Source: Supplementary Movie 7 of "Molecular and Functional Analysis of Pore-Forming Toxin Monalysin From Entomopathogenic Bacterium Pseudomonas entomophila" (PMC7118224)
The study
The authors purify the toxin Monalysin from the insect-infecting bacterium Pseudomonas entomophila. They test its toxicity on Drosophila cells and flies, and study its structure and behaviour in solution and in lipid membranes with electrical recordings and high-speed atomic force microscopy (HS-AFM). The toxin is made as a pro-form, which trypsin cuts into the active form.

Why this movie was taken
It looks at the pro-form, with no trypsin treatment, on a mica surface in a low salt buffer. In PBS the molecules moved too fast for fine detail to be seen; the low salt buffer holds them more firmly on the mica. There are no cells and no fluorescent markers: this is purified protein scanned by a probe tip in tapping mode. Colour shows height, dark being low and bright being high (scale 0 to 15 nm). Single panel, 40 × 40 nm, 200 × 200 pixels, 0.5 s per frame, with a clock at bottom right running from 0.5 to 42.0 s.

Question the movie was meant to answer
What do individual pro-Monalysin molecules look like when held on the surface, and does their shape or height change during imaging?

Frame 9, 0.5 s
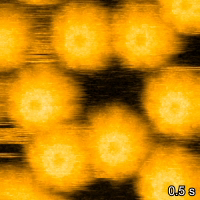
Pro-Monalysin is the stored, inactive form of a β-pore-forming toxin, here held on mica as separate, upright assemblies. Six are nearly whole in this field, and each has a broad body roughly 12 nm across, somewhat widened by the probe tip, topped by a raised ring about 6 nm wide with a shallow central dip. Crystallography from other work shows the pro-form as a doughnut-shaped 18-mer: two nine-subunit discs stacked face to face, with the membrane-inserting segments buried inside. Proteolytic cleavage normally removes the pro-peptide, letting the complex rearrange and insert a β-barrel pore into the gut cell membrane of the insect.

With neither trypsin nor lipid present, the experiment asks whether the uncut assembly keeps its shape and height or changes by itself. The molecules now look alike, round and similarly tall, as expected if each lies flat with its ninefold axis upright, probably as the intact double disc; one top view cannot prove the stacking or count the subunits. The dip need not be an open channel. They are close together but leave bare mica gaps, without a regular lattice. Streaks in some left-hand gaps probably come from loosely held protein moving faster than the scan.

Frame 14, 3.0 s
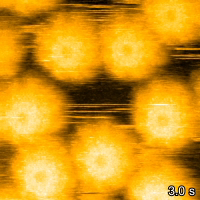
Most pro-Monalysin assemblies hold their form over these 2.5 s. None splits, flattens or leaves, and neighbours shift together by about 3-4 nm, nearly keeping their spacing, so this is mostly stage drift rather than toxin moving over the mica. That fits stable, uncut complexes held firmly in low salt.

One top does change. At 1.5 s the left assembly of the upper pair has a small streaky peak where its dip was, while its body stays whole and its neighbours keep their dips; by 2.0 s the dip is back. A changed tip would affect all of them, so a scrap of protein, flexible segments or a passing tilt probably filled the centre for under 1 s.

Mobile material appears between the complexes. Streaks enter the central gap at 1.0 s, are absent at 1.5 s, return strongly by 2.0 s and thin to a few lines by 3.0 s, without any molecule settling. This supports loosely bound protein hopping through faster than the scan can resolve, though whether it is whole assemblies, subunits or fragments is unknown.

The rings look taller at 3.0 s, mainly in the lower molecules, but the bare mica rises by about 0.5 nm too, so a shift in height baseline is more likely than coordinated activation.

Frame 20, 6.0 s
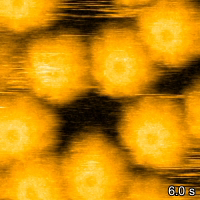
Most pro-Monalysin assemblies stay intact without trypsin, their rings and dips persisting as all drift together by about 4 nm. The tall look of the lower molecules fades as the mica darkens too, which strengthens the baseline explanation over activation.

One assembly, the left of the upper pair, behaves differently. Its ring is clear at 4.5 s, but from 5.0 to 6.0 s its top is uneven, with a streaky high patch on the side facing away from its partner, while the body stays whole. Probably the complex is wobbling or slightly tilted, or mobile protein is touching it; a partial rearrangement is possible but unproven.

In the central gap, a lower lobe rests between two assemblies at 3.5 s and is gone by 4.0 s. Streaks then fill the gap, peak around 4.5-5.0 s and vanish by 6.0 s. Mobile protein can therefore apparently pause beside anchored complexes, but it does not bind stably here. Whether the lobe is an assembly, subunit or fragment remains unclear.

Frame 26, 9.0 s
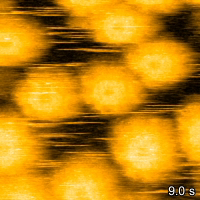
The uncut pro-Monalysin assemblies still hold together, and the odd one, left of the upper pair, now looks reversible. Its top is streaky at 6.5 s, shows a ring and dip again by 7.0-7.5 s, roughens at 8.0 s, smooths at 8.5 s and carries a few streaks over a visible ring at 9.0 s. This weakens the idea of a lasting rearrangement and favours wobbling, or mobile protein repeatedly touching it. The upper-right assembly briefly loses its clear dip at 8.0 s and regains it, so such disturbance is not unique to one complex.

Mobile protein crosses the central gap from 6.5 to 8.0 s, largely clears at 8.5 s and returns by 9.0 s, with no new complex anchoring there.

At 9.0 s the upper assemblies look squashed together and another comes into view, while lower ones stay round. This is probably fast drift during the scan, not the toxin flattening.

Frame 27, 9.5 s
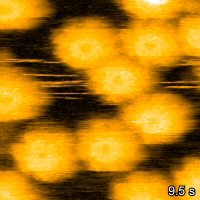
The uncut pro-Monalysin assemblies stay intact and keep their arrangement while the whole field moves by about 11 nm in half a second. All the complexes shift together, so the sample or scan position has moved, not the toxin. The upper assemblies that looked squashed at 9.0 s are rounder again with clear rings and dips, confirming that drift during the scan had distorted them. Newly exposed neighbours show the same ring and dip, so this form is common to the population.

The restless complex, left of the former upper pair, has lost its bright streaks and shows a complete ring with a faint dip, again favouring reversible wobbling or passing contact. Its right-hand neighbour beyond the pair now has a brief streak across its ring. One newcomer looks unusually tall, but it is cut off by the scan edge and cannot yet be interpreted.

Mobile protein still crosses the gap above the restless complex, while the visible part of the former central gap is clear. Nothing new has anchored in either.

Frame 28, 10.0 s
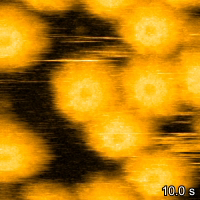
The uncut pro-Monalysin assemblies remain intact as the whole group drifts another 9-12 nm in the same direction. Neighbours seem to move apart along the drift direction and their rings look more circular, probably because drift is slowing and distorting the scan less. The 9.5 s rings were therefore still somewhat squashed, rather than fully recovered.

The newcomer that looked unusually tall is now fully in view with an ordinary ring and dip, no taller than its neighbours, so it gives no evidence of a second conformation. The streak across the ring beyond the former upper pair has gone, again a passing disturbance. The restless complex has mostly left the field, so it can no longer be followed.

Mobile protein has cleared from the gap above that complex, but streaks now cross the previously quiet gap further up and fill more of the right-hand one. It probably keeps sampling bare mica without anchoring, while the bound complexes hold their shape.

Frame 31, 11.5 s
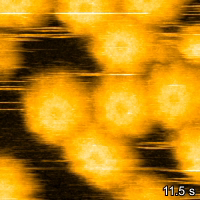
The uncut pro-Monalysin assemblies still keep their rings and arrangement as the whole group drifts about 3 nm by 11.0 s, then about 5 nm sideways in the next half second. This is again probably sample or scan movement. Newcomers at the right edge cannot be counted as newly anchored; one of them, cut off there at 11.5 s, shows a bright top without a dip.

Individual tops stay as they were. The leftmost full assembly keeps a dip of about 1 nm through 11.0 s. At 11.5 s its dip is shallower, but so are those of its neighbours in the same scan, and the lowest ring is skewed, so the sideways drift rather than an opening or closing of single complexes explains the difference.

Mobile protein switches between gaps: streaks crowd the lower-right gap through 11.0 s, then largely clear, while the left gap alternately fills and empties. One line at 11.5 s crosses several complexes at once, so that streak is more likely tip disturbance than protein.

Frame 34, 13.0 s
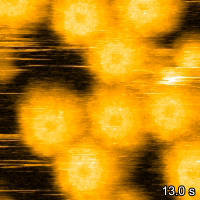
The uncut pro-Monalysin assemblies still hold their rings and arrangement, with clear dips in the leftmost and central complexes from 12.0 s. The lowest ring, skewed at 11.5 s, is round again as sideways drift slows, supporting scan distortion. The lower-left complex leaves with the shared drift of about 3 nm and need not have detached.

The object at the right edge is different. As drift brings more of it in from 12.0 s, it shows a narrow bright peak and no dip, though it is still cut off. Low material fills the space between it and the nearest ringed complex.

A new feature appears only at 13.0 s: a streaky patch, taller than any ring, in the crowded junction beside this dipless object. It spans about a dozen scan lines, roughly 30 ms, so mobile protein may have briefly lodged on top of the neighbours; tip disturbance or a displaced part of a complex is also possible. Elsewhere, streaks leave the lower-right gap and return to the left ones without anything anchoring.

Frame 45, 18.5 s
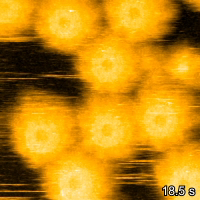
The ringed pro-Monalysin assemblies again hold their shape and height, drifting together by only about 2-3 nm over 5.5 s, so the uncut complex still shows no spontaneous activation. The right-edge particle remains an exception to the common form: with more of it in view, it has a narrow body and a single peak about as high as the rings, and it stays dipless to 18.5 s. It may be a tilted or edge-on assembly, or an incomplete one; it has looked this way since it entered, so no conversion is seen. The tall patch beside it at 13.0 s is gone by 13.5 s.

Low protein settles between this particle and the ringed complex on its left. A dark cleft separates them at 14.0-14.5 s; low material returns from 15.0 s, bridges them by 16.0 s and is still there at 18.5 s. That is the longest stay so far, probably because several neighbours hold it.

Elsewhere the stops are brief. A broad, ringless lobe swells into the left gap at 14.0 s and is small again by 14.5 s, more than drift explains; another fills the notch above two complexes at 16.5 s and is gone by 17.5 s. Streaks accompany these pauses, suggesting weak binding in more open sites.

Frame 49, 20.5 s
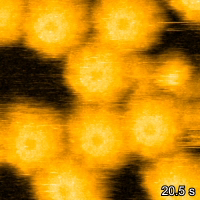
The ringed pro-Monalysin assemblies stay intact and equally tall for another 2 s, all drifting together by about 3 nm, mostly after 19.5 s. Small bright flecks on their rims change from frame to frame while the ring and dip remain, so they give no sign of uncut toxin activating.

The drift brings the odd ringless particle more fully into view. Its distinct body is only about 7 nm wide and still carries one narrow, dipless peak, so a ring cut off by the scan edge no longer explains it. It moves with its neighbours, and the low material linking it to the ringed complex on its left moves with them too, so both are anchored. A partial or damaged assembly, or a tilted one partly hidden among neighbours, remains possible; its peak is streakier at 20.5 s, perhaps from wobbling.

In the open gaps mobile protein still does not settle. The left gap is clear at 19.0 s, holds streaks and a brief low ledge at 19.5 s, then clears by 20.5 s. The lower-right gap empties at 19.5 s, refills at 20.0 s and empties again, so the gaps do not fill in step, favouring local visits over tip disturbance alone.

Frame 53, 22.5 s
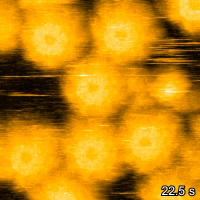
Mobile protein pauses once more beside an anchored pro-Monalysin assembly without staying. Streaks enter the left gap at 21.0 s, and at 21.5 s a smooth, ringless lobe about 7-8 nm wide and lower than the assemblies sits against the lower-left complex; by 22.0 s it has gone. It held still for about 20 consecutive scan lines, so it was bound for at least roughly 50 ms but under 1 s. Its width is closer to the odd ringless particle than to a full assembly, so a fragment or partly assembled toxin is possible, though its identity is unproven. Lines running across both gap and neighbouring complex at 21.5 and 22.5 s may be tip disturbance.

The lower-left complex loses its dip under streaks at 21.0 s, is rough again at 22.0 s and shows a clear dip at 22.5 s, suggesting transient contact or wobbling. All other ringed assemblies keep their form as they drift together by about 3 nm, while the ringless particle keeps its single, flickering peak. Nothing suggests activation.

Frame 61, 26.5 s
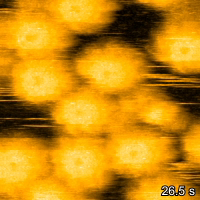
Protein bound beside the odd ringless particle spreads into a larger ledge. The low bridge to the ringed complex on its left was already there; at 23.0 s a dark notch still cuts in above it. Streaks cross the notch, it is filled by 23.5-24.0 s, and the enlarged, smooth ledge remains through 26.5 s, with no ring. More protein has probably joined a pocket with several neighbours. Alternatively, ledge and particle are one tilted assembly that changed position, since together they span nearly a full body with the peak off-centre.

The upper-right assembly becomes restless, as one did earlier. Its dip weakens at 23.5 s and is clear again at 24.0 s; at 25.5 s a tall streaky patch sits on one side of its ring, streaks cross it at 26.0 s, and the dip is lost at 26.5 s. The body stays whole, so contact by mobile protein or wobbling is likelier than rearrangement; drift blurs the last frame.

A weaker site at the right of the lower-right complex shows exchange: low material gives way to streaks at 24.0 s, a lobe returns at 24.5-25.0 s, then streaks replace it.

The other ringed assemblies stay whole. At 26.5 s the upper ones have moved about 7 nm and the lowest only about 1 nm, so their squashed outlines reflect drift during the scan, not activation.

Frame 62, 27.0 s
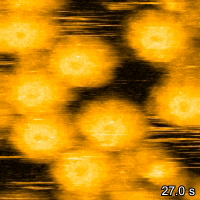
The uncut pro-Monalysin assemblies keep their rings and arrangement while the whole group drifts another 11 nm or so in half a second. Neighbours hold nearly the same spacing, so this is again sample or scan movement. Complexes newly brought into view show the same ring and dip, slightly squashed, probably because drift continues during the scan; the ringed form is the usual one, with the ringless particle an exception.

That particle and its adjoining low ledge move with the anchored complexes and stay joined. The enlarged ledge has now lasted about 3 s, and some low material has linked the particle to its ringed neighbour since about 16 s. This favours stable attachment over a passing visit, but still cannot separate bound protein from one tilted assembly. Low material beside the right-edge complex also survives the shift, so it too appears held among neighbours.

The restless complex above the particle still has a rough ring crossed by a line, but a faint dip is back, which again favours transient contact or wobbling. Mobile protein probably still causes the streaks in both side gaps and the newly exposed upper one, while the bare mica between the upper complexes stays almost clear.

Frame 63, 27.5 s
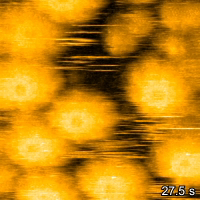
The field of anchored pro-Monalysin drifts another 11-12 nm together in half a second, and this exposes a more mixed population. The familiar assemblies keep their spacing, bodies and rings, so the uncut complexes still show no activation. The right-hand upper ring is rounder but its dip is fainter, as seen reversibly before. The ringless particle and its ledge have left the field, ending that observation.

Several newcomers lack the usual ring. A smooth two-lobed object, each lobe about 6 nm wide, stands only about two-thirds as high as the ringed assemblies, near another narrow peak. These are probably partial assemblies or fragments; a tilted complex is possible. A broad body at the left is different: it is nearly as wide as its neighbours but slightly lower, with only a faint arc around a shallow dip. All came from outside the field, so none was seen converting or binding, and the ringed form, though usual, is not the only one.

Streaks now cross the previously clear gap between the ringed complexes, probably mobile protein visiting it, while part of the streaked gap above has cleared.

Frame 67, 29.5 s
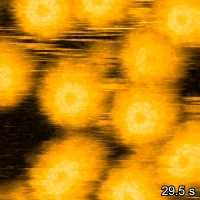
The low body on the left proves to be a variant of the pro-Monalysin assembly. By 29.5 s it is fully in view, nearly as broad as its neighbours, with the same faint one-sided arc around a shallow dip, but its top stands about 1 nm lower than their rings of roughly 10-11 nm. It is probably tilted or missing part of its top. A single disc is unlikely, since that should be near half height, and trypsin-cut toxin in the same study's other movies stands less than half as tall. Since it was already low at 27.5 s, this is no conversion.

Smaller material is looser. A smooth lobe about 7 nm wide docks beside the variant at 28.0 s and is gone by 28.5 s, another sub-second pause. Streaks break up the two-lobed object at 28.5 s, yet a smooth-edged part seems to remain at 29.0 s, suggesting wobble rather than release.

The ringed assemblies keep their form while the field drifts roughly 20-25 nm sideways after 28.5 s, slanting outlines at 29.0 s. The newly exposed lower-left mica is nearly streak-free, so mobile protein visits gaps unevenly.

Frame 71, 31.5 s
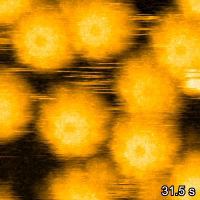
Mobile protein reaches even the broad bare mica at the lower left, so its quietness at 29.5 s was a lull, not avoidance of that patch. Streaks cross it from 30.0 to 31.0 s and clear by 31.5 s. At 30.0 s a low ledge also bridges the lower end of the gap beside the left-edge assembly. It begins abruptly, and the way drift squashes the rings shows that the scan met the streaks before the ledge, so mobile protein probably stopped there as the tip passed and stayed for at least a dozen scan lines, roughly 30 ms. A small lobe beside the lowest complex at 31.5 s may be another such pause.

The low variant keeps its faint, one-sided arc throughout and stays about 1 nm below its neighbours, making a stable tilt or missing top material likelier than wobbling. Beside it, at the right edge, a patch taller than any ring appears only at 31.5 s, resembling the transient one at 13.0 s. Protein lodged on top of its neighbours or tip disturbance could explain it.

The ringed pro-Monalysin assemblies remain intact through about 6 nm of shared drift, mostly after 30.5 s, with no sign of activation.

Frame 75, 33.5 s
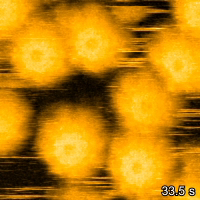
Something sits loosely but repeatedly at one site beside the low variant. The patch taller than any ring, which I likened to the transient at 13.0 s, recurs as streaks at 32.0 and 32.5 s and as a solid block at 33.0 s, staying near the same neighbours as they drift. It is gone by 33.5 s. About 1.5 s at one site makes random tip disturbance unlikely and favours protein wobbling on top of, or rebinding to, its neighbours.

Elsewhere visits stay short. The small lobe beside the lowest complex is lost by 32.0 s, low material bridges the left gap only at 33.0 s, and by 33.5 s a smooth lobe has docked in the upper gap. The central gap ends clear.

The ringed pro-Monalysin assemblies drift about 3-4 nm and remain intact. A bright line crossing two of them at 32.5 s is probably tip disturbance; both show clear dips at 33.5 s. The variant stays low with its one-sided arc, so nothing suggests activation.

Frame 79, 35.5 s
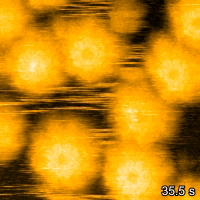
One uncut pro-Monalysin assembly, the left of the upper pair, changes its top. Its dip of about 1 nm is still present at 34.5 s, but at 35.0 s it is nearly filled and at 35.5 s a small peak stands in its place while the body stays whole. Because neighbours keep their dips, a changed tip is unlikely. Probably a small piece of protein or flexible segments fill the centre, or the complex has tilted; a local rearrangement is possible, and whether it reverses will help decide. A different complex did the same briefly at 1.5 s. The low variant also becomes streaky on its raised arc, suggesting wobble or contact.

Mobile protein favours pockets between several complexes. At 34.0 s the scan meets bright lines in the upper three-way pocket and then a smooth ledge, as if protein had just stopped there; a smaller ledge returns at 35.5 s. A lobe on the right-hand assembly's shoulder lasts about 1 s before leaving, while another, about 7 nm wide, stays in the upper gap from 34.5 s. Streaks refill the central gap from 34.5 s.

The other ringed complexes stay intact through about 2 nm of shared drift.

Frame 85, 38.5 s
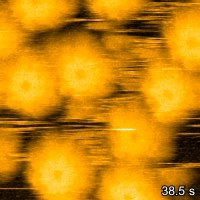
The changed top of the uncut pro-Monalysin assembly, left of the upper pair, was reversible. The central peak is gone by 36.0 s, a dip of about 1.2 nm is back and it stays through 38.5 s. This argues against lasting rearrangement and favours a small piece of protein or flexible segments briefly filling the centre, or a passing tilt. The low variant also loses its streaks; by 38.5 s its arc is fainter. All rings read about 0.3 nm lower then although the mica is no darker, probably an after-effect of the tip disturbance that made the bright band at the end of the 38.0 s scan.

Mobile protein holds for long in the upper gap: the lobe persists, changing outline, until 37.5 s, about 3 s in all, before streaks break it up at 38.0 s and low material partly returns. The central gap alternates between streaked and clear. At 38.5 s its streaks give way, along the scan, to a low ledge between three neighbours, probably another arrival in a pocket.

The assemblies drift together about 4 nm without activating.

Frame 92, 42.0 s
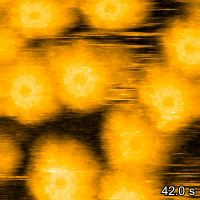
Mobile protein shifts between several weak binding positions in the upper gap of the pro-Monalysin layer. At 39.0 s a smooth lobe hangs from the upper assembly, with bare mica separating it from the complex below. By 39.5 s low material lies along that lower complex, and at 40.5 s a lobe sits on its shoulder while the upper side is clear. Lobes at 41.0 and 41.5 s appear abruptly after streaks as the scan advances, and the first is cut off again within about a dozen lines, so protein seems to have stopped and left in tens of milliseconds. A broad ledge is back at 42.0 s and gives way to streaks. This may be one fragment hopping among neighbours or several exchanging; half-second frames cannot tell. The central gap, streaked until 40.5 s, is clear by 41.5 s.

The ringed assemblies drift only 1-2 nm and end with their dips visible. The low variant's arc now reads as a faint, nearly complete ring, still about 1 nm lower than the others, which favours a ring-topped complex that is tilted or slightly shorter. Across 42 s, no followed complex shows lasting change in shape or height, and none drops toward the much lower height that trypsin-cut toxin shows in the same study's other movies.

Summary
Pro-Monalysin is the uncut, stored form of a pore-forming toxin. In other work it is a doughnut of 18 subunits, two stacked nine-subunit discs that bury the membrane-inserting segments; light scattering also gave about 18 subunits and cleavage raised its toxicity (PMC3182943). Here most assemblies stood upright on mica, each a broad body topped by a ring about 6 nm wide with a central dip about 1 nm deep, rising roughly 10-11 nm above the mica. They kept this form while drifting together, most strongly at 9.0-10.0, 26.5-27.5 and 28.5-29.5 s, so different complexes were followed for limited spans.

Individual tops changed briefly: one lost its dip at 1.5 s and was rough from 5.0 to 9.0 s, another was disturbed at 25.5-26.5 s, and a third carried a central peak at 35.0-35.5 s. A few objects differed: a narrow, single-peaked particle (11.5-27.0 s) and a variant about 1 nm lower with a faint arc (27.5-42.0 s). Between complexes, mobile protein probably made the streaks and short-lived lobes. In open gaps these stayed under 1 s; in pockets they lasted about 3 s (34.5-37.5 s), or about 11 s beside the particle (16.0-27.0 s). No activation was seen.

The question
The movie answers this partly. Shape is answered clearly: held pro-Monalysin is typically a round body with a raised ring and central dip, seen at 0.5, 10.0, 22.5 and 42.0 s. The lower variant and single-peaked particle show that the population is not uniform. On change, no followed complex showed a lasting change in shape or height. Apart from small shared shifts in baseline or tip (3.0, 38.5 s), ring heights held within about half a nanometre, and the clearest local change reversed (35.0-36.0 s). The study's other movies show what a real change looks like: with trypsin the layer falls to less than half its height, and harder tapping flattens even uncut toxin. Neither happened here. Drift limited how long each complex was followed, and heights come from the colour scale. Top views cannot count subunits, prove two stacked discs or show whether the dip is open.

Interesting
First, a nearly full-width variant stayed about 1 nm lower than its neighbours from 27.5 to 42.0 s. That is far from half height, so a single nine-subunit disc is unlikely; a tilted or incomplete complex fits better. I am confident it is lower, but unsure why. Height histograms of many particles, with mass photometry of the same sample, could test this.

Second, lobes about 7 nm wide and about two-thirds of ring height repeatedly stopped beside anchored complexes, longest in pockets between several. Several appeared abruptly within a scan, after streaks. They could be subunits, fragments, partial assemblies or partly hidden whole ones; in PBS the same study marks pro-Monalysin dissociating and rebinding. Repeated visits are likely; identity is a guess. Faster line scans, varied protein and salt concentrations, and lower tip force would help.

Third, single tops lost or filled their dip while neighbours kept theirs (1.5, 35.0-35.5 s). Flexible surface segments, tilt or passing protein could explain it. Reversal within about 1 s is clear, the cause is not. Cross-linked or segment-deleted pro-forms, imaged at several tip forces, could separate these.

